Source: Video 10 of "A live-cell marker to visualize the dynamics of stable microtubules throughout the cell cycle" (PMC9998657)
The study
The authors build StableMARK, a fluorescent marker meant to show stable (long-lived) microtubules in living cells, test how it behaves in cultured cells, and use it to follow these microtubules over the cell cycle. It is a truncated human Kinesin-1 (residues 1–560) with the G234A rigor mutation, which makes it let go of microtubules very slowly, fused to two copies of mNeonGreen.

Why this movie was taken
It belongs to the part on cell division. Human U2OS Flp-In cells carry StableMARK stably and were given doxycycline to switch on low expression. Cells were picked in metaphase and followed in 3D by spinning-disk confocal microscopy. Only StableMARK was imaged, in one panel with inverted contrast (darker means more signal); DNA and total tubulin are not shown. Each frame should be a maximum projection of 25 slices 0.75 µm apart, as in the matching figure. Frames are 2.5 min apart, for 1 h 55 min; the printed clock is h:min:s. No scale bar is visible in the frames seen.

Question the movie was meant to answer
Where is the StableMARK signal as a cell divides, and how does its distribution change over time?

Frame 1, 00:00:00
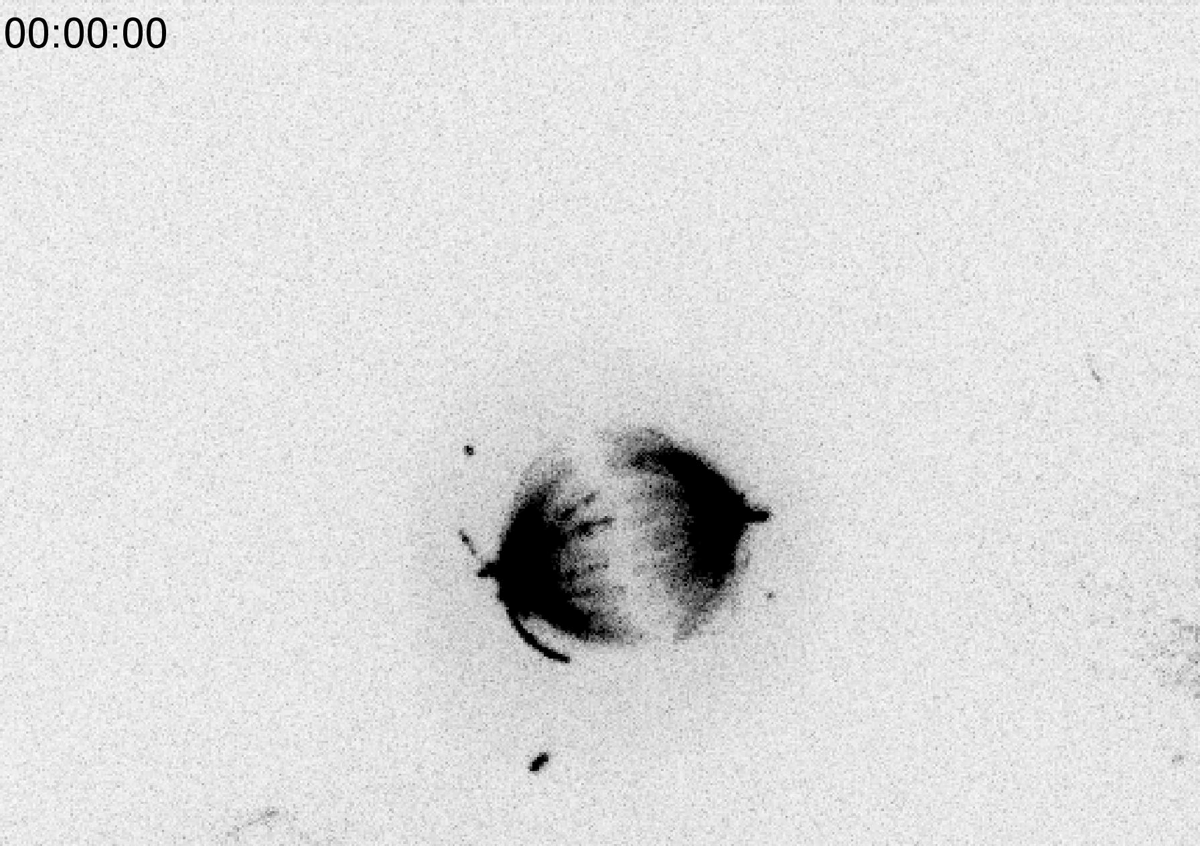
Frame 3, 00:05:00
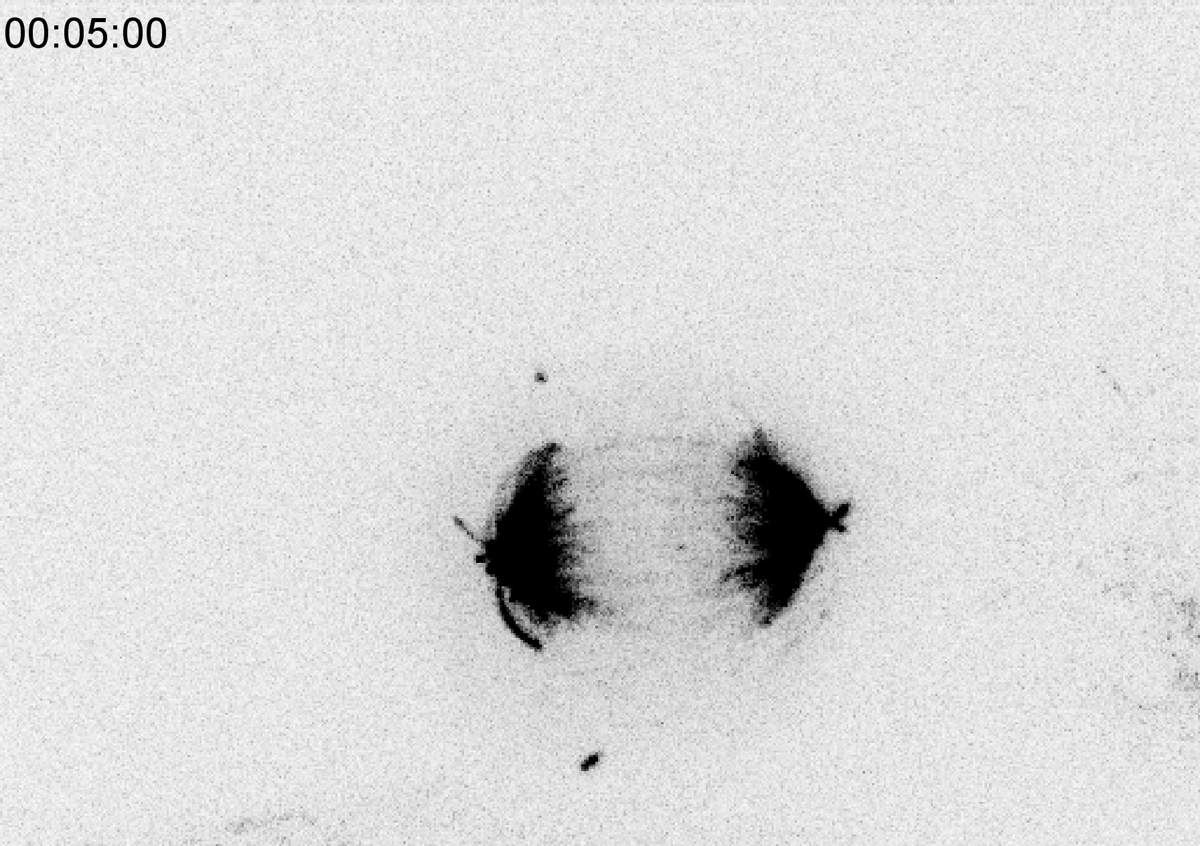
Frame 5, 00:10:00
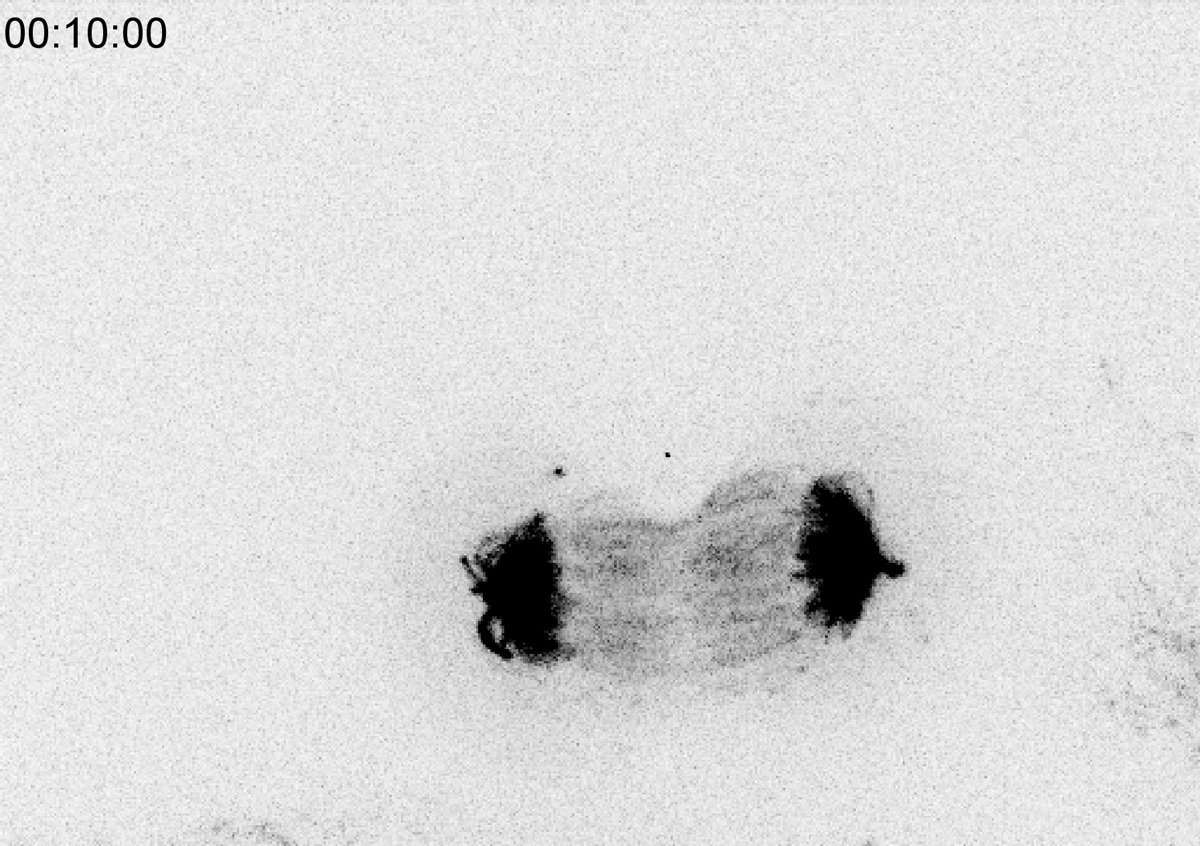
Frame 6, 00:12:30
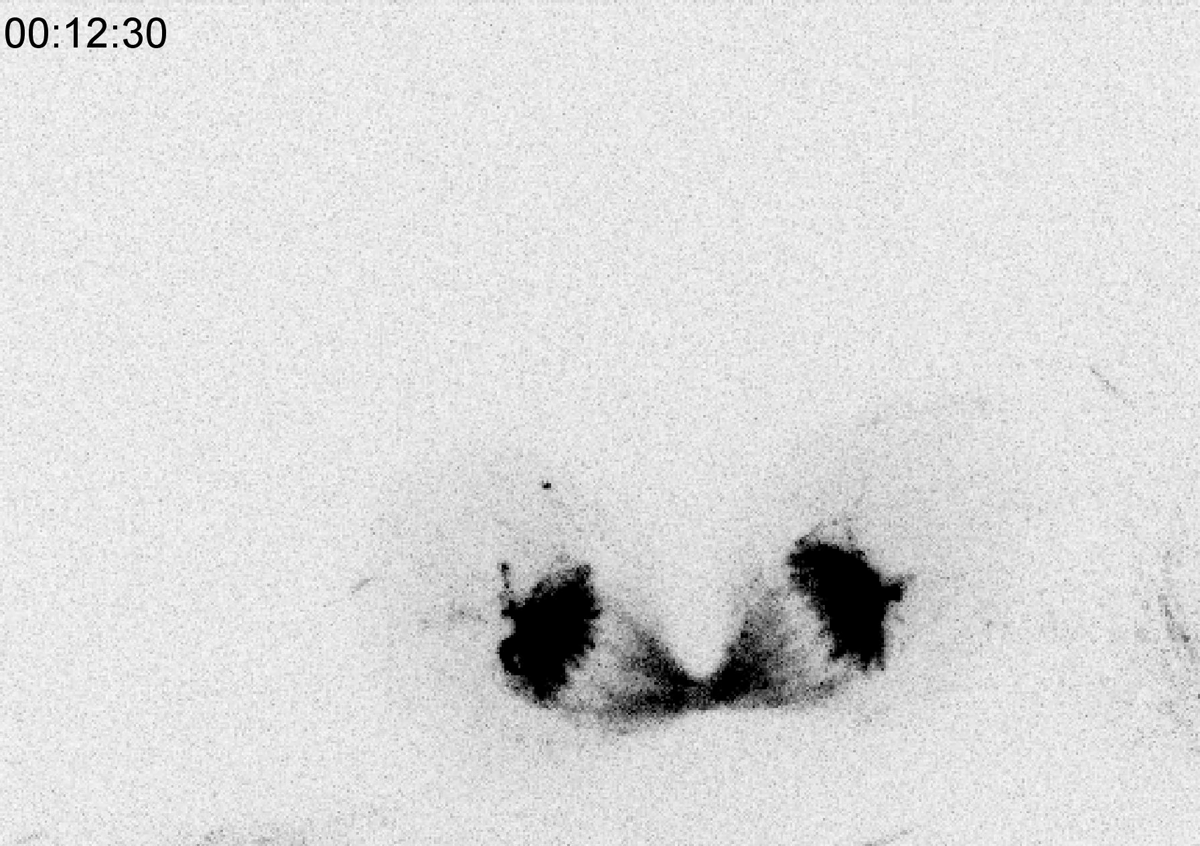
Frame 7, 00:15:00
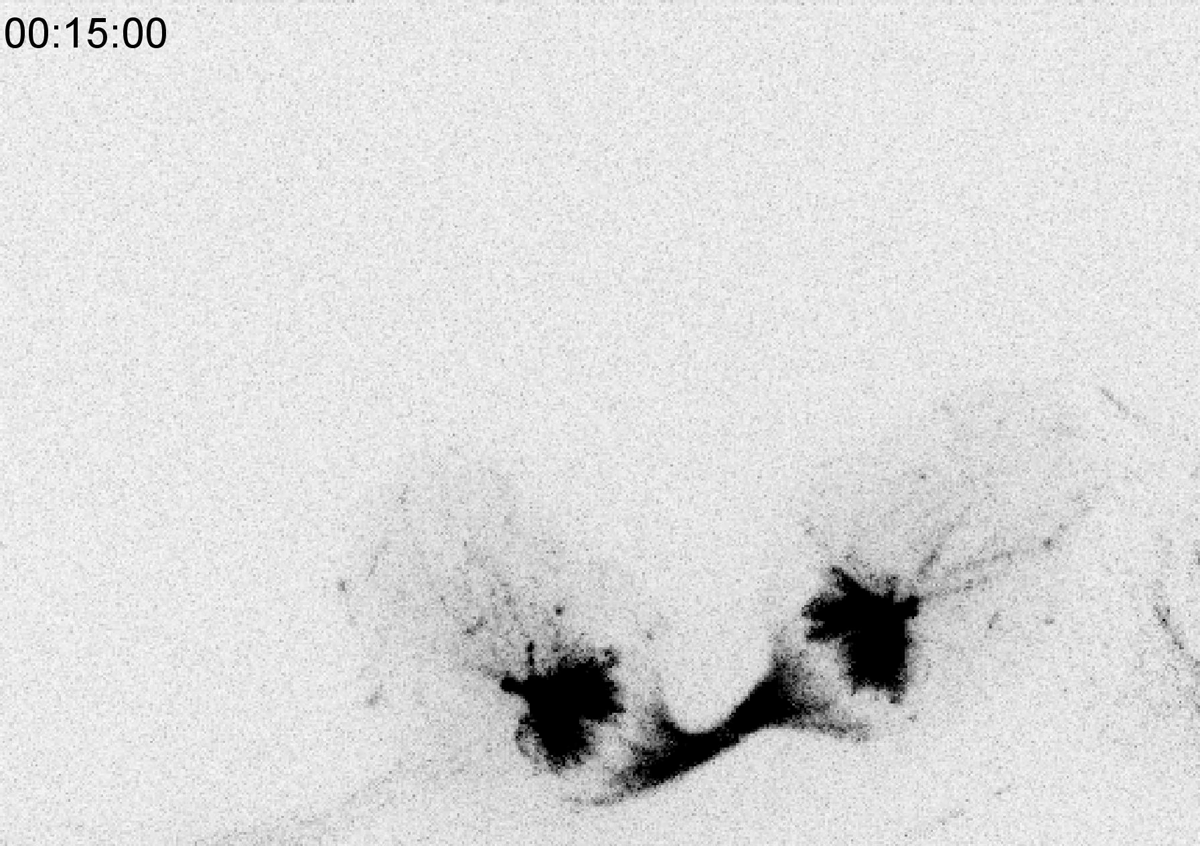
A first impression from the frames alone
A thick curved microtubule bundle present in metaphase is probably inherited by only one daughter and persists for nearly two hours. Frames show a dense curved bundle beside one half-spindle at 00:00:00. It curls up by 00:10:00, and a rod, loop or hook, then a curved arm, stays at the same pole to 01:55:00. Interphase microtubules normally disassemble at mitotic entry, and the sister pole has no equivalent. Inference: one daughter receives an old stable bundle whole and so starts interphase with a different array. Its bend, curl and re-opening fit an elastic bundle that is confined and then released. Crowding at about 00:12:30-00:25:00 breaks the tracking, and a marker-induced bundle or aggregate is possible.

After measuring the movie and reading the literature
One daughter cell keeps an old-looking microtubule rod
In the one cell filmed, a thick curved rod lit by a stable-microtubule marker sits at one of two spindle poles when filming starts, and a similar arm, probably the same rod although its track is lost for about 10 minutes, remains in that daughter for nearly two hours; its origin, and whether the marker itself preserved it, are untested.

The deciding tests could not be run: this movie has no tubulin channel, starts in metaphase, follows one cell, and has no unmarked control. What follows is one case.

Most interphase microtubules are taken apart when a human cell enters mitosis. Here a thick curved rod, positive for the stable-microtubule marker, lies outside the left half-spindle and joins its pole in the first frame. It has 3.2-3.9 um of visible arc over 10 minutes while it bends into a loop of about 1.3 um radius as the spindle elongates. The authors' 3D rendering, Fig. S6D, shows the same arm and loop, so it is not a projection artefact.

Its identity is then uncertain for about 10 minutes. At 15 min a faint loop edge and a thick stub coexist; at 17.5-20 min there is one rod; at 25 min that rod resolves into a hairpin and then a C of 3.6-3.7 um. I infer one loop turning through an edge-on view, at about 80%. An arm then opens and stays at that pole to 115 min. Its arc varies from 3.6 to 5.5 um, its base was picked by eye, and the display is saturated, so identity is not proved.

The sister has no comparable arm for most of the movie, but it is not empty: a forked stub and later a thin hook appear, and at the end the longest dark filaments are equal on both sides.

A pre-mitotic origin is inferred, at about 65%. The paper reports stable fragments moving into the forming spindle, and in Fig. 8B an unarrowed bright rod ends at one of two poles. Interphase cells hold similar rods. Against commonness, I noticed no such arm in the 4 metaphase cells of Fig. S6A or the 3 unmarked cells of Fig. S6B. One-sided inheritance needs no special mechanism: what is attached to one pole goes with it.

The marker may be part of the cause. It bundles microtubules at high expression, though the authors report no acetylation change at low expression. The nearest opened paper, PMC5778756, shows that a non-phosphorylatable MAP7 fragment makes interphase microtubules persist to the end of division. What is left as new is one probable example of a whole bundle lasting into one daughter's next interphase; the source shows it in figures without comment.

Next test: photoconverted tubulin followed from G2 to G1, acetylated tubulin in unmarked mitotic cells, and a count across expression levels.

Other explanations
The rivals overlap, so the figures do not sum to 1.
1. Bundle made or strongly thickened by the marker, as the whole cause (about 25%). For: high expression bundles acetylated microtubules; other rods in this cell; no arm noticed in unmarked cells of Fig. S6A,B. Against: low-expression line; spindles look normal by acetylated tubulin in Fig. S6A. Needs unmarked cells; not run.
2. The later arm is a different structure, grown after telophase (about 20%). For: stub and faint loop coexist at 15 min; the rod at 17.5 min lies on the other side of the pole; the arm later reaches 5.5 um. Against: hairpin at 25 min and matching arc.
3. K-fibre or astral bundle formed within mitosis (about 15%). For: starts at the pole; nothing was filmed before metaphase. Against: lies outside the half-spindle and outlasts most of the spindle remnant.
4. Retained ciliary axoneme (about 6%). For: pole-attached, 4-5 um, one side only. Against: bends to about 1.1 um radius and reopens, which from general knowledge is hard for an axoneme; a similar rod lies free in the cytoplasm. No cilium marker.
5. Tubulin-free marker aggregate (about 3%): unlikely for a flexible filament, not excluded here.
6. Imaging artefact (under 2%): moves and changes shape with the pole, and appears in the authors' 3D rendering.

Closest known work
Nearest opened: PMC5778756 (passages), HeLa with a non-phosphorylatable Ensconsin/MAP7 domain. Same: a microtubule-binding construct lets interphase microtubules outlast mitotic entry; Results say clusters join the spindle or stay outside it until the end of division, while its Discussion says they were not incorporated into the nascent spindle. Differs: other protein and cell; clumps, not one pole-attached rod; no passage seen on one daughter or G1. It cites Rusan 2002 (not opened) for dynein-dependent movement.
PMC9998657 (source, opened): import of stable fragments in prophase; not survival to G1 in one daughter.
PMC11471893 (passages): StableMARK microtubules have expanded lattices; no mitosis passage found.
Listing only, not opened: PMC3988969 (microtubule inheritance in Trypanosoma brucei), PMC10629821 (asymmetric centrosome inheritance in human neural progenitors).
Left as new: one probable example, in 1 cell, of a whole pole-attached bundle lasting from metaphase to nearly 2 h in one daughter.

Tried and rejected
Matching the bundle across the gap by intensity: rejected, 61-100% of trace pixels are saturated. Width as bundle thickness: upper estimate only. Arc length as proof of identity: agrees just across the gap, but varies from 3.6 to 5.5 um later, with the base picked by eye. Automatic sister comparison: left skeletons include the pole mass, and the sides are equal at the end. Traces of frames 11, 36 and 38 are poor; their turn and radius were not used. Stub at 15 min as the growing arm: kept as rival 2. Searches found no paper on one-sided inheritance of a microtubule bundle in mammalian cells, but cover only open titles and abstracts. No calls were left for further tests after the check.

